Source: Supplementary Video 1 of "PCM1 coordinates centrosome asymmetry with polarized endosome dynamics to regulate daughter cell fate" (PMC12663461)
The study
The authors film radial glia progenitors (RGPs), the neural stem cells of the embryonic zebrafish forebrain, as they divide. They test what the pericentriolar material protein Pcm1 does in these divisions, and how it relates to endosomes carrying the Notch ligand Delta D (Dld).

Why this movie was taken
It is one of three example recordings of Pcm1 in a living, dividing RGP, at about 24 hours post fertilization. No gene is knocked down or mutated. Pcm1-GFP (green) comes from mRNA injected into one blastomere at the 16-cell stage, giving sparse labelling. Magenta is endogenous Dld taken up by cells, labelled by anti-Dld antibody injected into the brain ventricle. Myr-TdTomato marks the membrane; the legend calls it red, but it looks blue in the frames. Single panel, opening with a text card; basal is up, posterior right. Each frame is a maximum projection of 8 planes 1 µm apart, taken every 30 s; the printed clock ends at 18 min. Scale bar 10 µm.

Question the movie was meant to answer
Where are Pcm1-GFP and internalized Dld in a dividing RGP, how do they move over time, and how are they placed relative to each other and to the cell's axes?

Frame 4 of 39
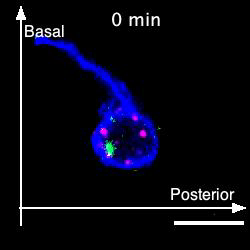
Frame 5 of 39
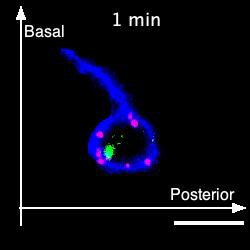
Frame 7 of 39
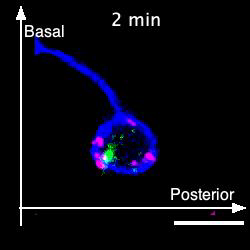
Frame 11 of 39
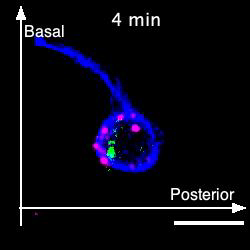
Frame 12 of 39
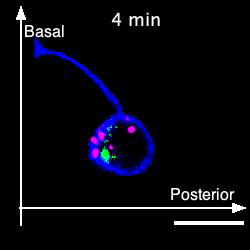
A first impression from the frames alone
The main Pcm1 store changes sides late, passing through the division plane. Seen: the cluster stays anterior through about frame 22. It loosens into an apical band (23-24), gathers near the midline (25-28), straddles the membrane band (29-32), and is compact in the posterior daughter from frame 33. The posterior outcome therefore arises during cytokinesis and is not present from the start. Established: satellites usually disperse in mitosis and regather around centrosomes. Inference: the store leaves an anterior anchor, uses midzone microtubules and is captured posteriorly. Loss on one side with reassembly on the other, or a tilting cell, could look similar. Pcm1-GFP is expressed from injected mRNA.

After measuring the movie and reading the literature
Pcm1 cluster switches sides during cell division
In one filmed fish brain stem cell, the main cluster of the protein Pcm1 sat at the front before division, lay mid-cell while the cell split, and ended in the rear daughter; a second cell's cluster also approached the middle but stayed with the front daughter.

The decisive tests are missing: these movies have no centrosome, chromatin or microtubule marker and no photoconversion, so whether the same Pcm1 moves, and what moves it, cannot be tested here. What can be tested is position.

In Video 1 the observation holds. Nearly all bright Pcm1-GFP lies anterior for about nine minutes (index -0.91 to -1.00 through frame 19). At frames 23-25 it shifts along the apical side to mid-cell, stays between two dark regions that are probably the separating nuclei, and is posterior from frame 33 (+0.80, then +1.00 at frame 35). Changing the green threshold does not alter this.

The path is not perfectly clean. The sign change falls at frames 30-31 or 31-32 depending on the midline. The index steps back at frame 28. At frame 32 total green drops by about 30% and loses all saturated pixels before a compact cluster appears at 33, so partial dispersal and reassembly is a real rival. Some green overlapping the membrane signal stays near the furrow to the end.

The switch across division is seen in 1 of 3 Pcm1-GFP movies. Approach to mid-cell at division is seen in 2 of 3. In Video 2 the cluster lies anterior just before division, nears the middle at frame 28 (index -0.41, from -0.79 to +0.04 with midline shifts), and stays with the anterior daughter. It had also begun posterior of its midline and moved anterior before elongation, so the pre-division side is not a fixed anchor either; early rotation could explain that. Video 3 has no main cluster. Nothing here establishes how often cells switch.

Bulk relocation through mid-cell is my preferred reading for Video 1. Rotation is unlikely there because the cluster is mid-cell while the cell elongates along the anterior-posterior axis. Passive entry between the nuclei and partition by the furrow explains both cells about as well as directed transport. Posterior capture is untested.

The paper covers much of this. It shows central-zone Pcm1 in fixed anaphase cells, posterior enrichment at telophase, and 18 of 71 metaphase cells with anterior Pcm1. Fig. 1i shows this cell from about the midline stage onward, omitting the anterior phase. Its model starts at the posterior mother centrosome. A referee asked for this time course and the authors declined. The route resembles Sara endosome dispatch.

What is left is one living example in which the daughter inheriting the cluster is opposite to its pre-anaphase side, plus one that keeps its side: a lead for a centrosome-marked, many-cell study.

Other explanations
These can combine, so percentages need not sum to 100.
1) Passive entry into the space between nuclei and partition by the furrow, about 40%. For: Video 2 goes to the anterior side; the Video 1 shift happens as the furrow band is dense. Against: the cluster begins moving at 23-24, about 1-2 min before clear elongation.
2) Dispersal and reassembly, wholly or in part, about 30%. For: loosened at 31-32, total dips at 32 and loses all saturation, then compact at 33; satellites are known to disperse in mitosis and re-form; centrioles can move toward the bridge in cultured cells. Against: the dip is about 30%, lasts one frame, and the total normally varies twofold.
3) Spindle rotation or tilt with the cluster fixed to a pole, about 10%. For: no centrosome marker; Video 2's early side change could be rotation before anaphase. Against, in Video 1: cluster is mid-cell at 26-30 while the cell elongates along A-P.
4) Display, focus or expression artefact as the cause of the change of side, about 5%. Clipping and overexpression may well exaggerate the compact cluster.

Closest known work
Nearest: PMC12663461 (source, opened). Same movie, central-zone Pcm1 and posterior telophase enrichment, fixed anterior metaphase cells. Left as new: the same living cell going anterior to mid-cell to posterior, and Video 2 approaching mid-cell but ending anterior.
PMC5467175 (opened): fly Sara endosomes with Notch/Delta go to the central spindle and are dispatched to one daughter; same route, different cargo and organism.
PMC11006876 (opened): zebrafish spinal cord precursors; Sara endosome asymmetry rises in anaphase and peaks 75 s after cytokinesis onset; similar late timing, not Pcm1.
PMC8650133 (opened, review): satellites disappear in mitosis and reappear; no division-plane transit in the passages read.
PMC2893098 (opened): centrioles move during cytokinesis in cultured cells, sometimes to the bridge; a possible basis for the late position, not Pcm1.
PMC13475681 (abstract only): recycling endosomes biased by centrosome age.

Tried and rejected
Whole-cell drift (outline roughly static). Repeated frames (only title card). Threshold choice (early and late sides unchanged). Exact frame of crossing (depends on midline). Dld as a timing ruler: Dld index turns positive at 27, before Pcm1, but one large endosome already posterior and a fading anterior rim cluster dominate it; no lag claimed. Micrometre distances (bars disagree). Automatic segmentation of Videos 2-3 (dense membrane background; hand boxes, Video 2 retested with 5 px midline shifts). Withdrawn from my first report: "steady total green" and Video 2 "the same trip and back", which ignored its early posterior start. PCM1 midbody/furrow search found no direct match.

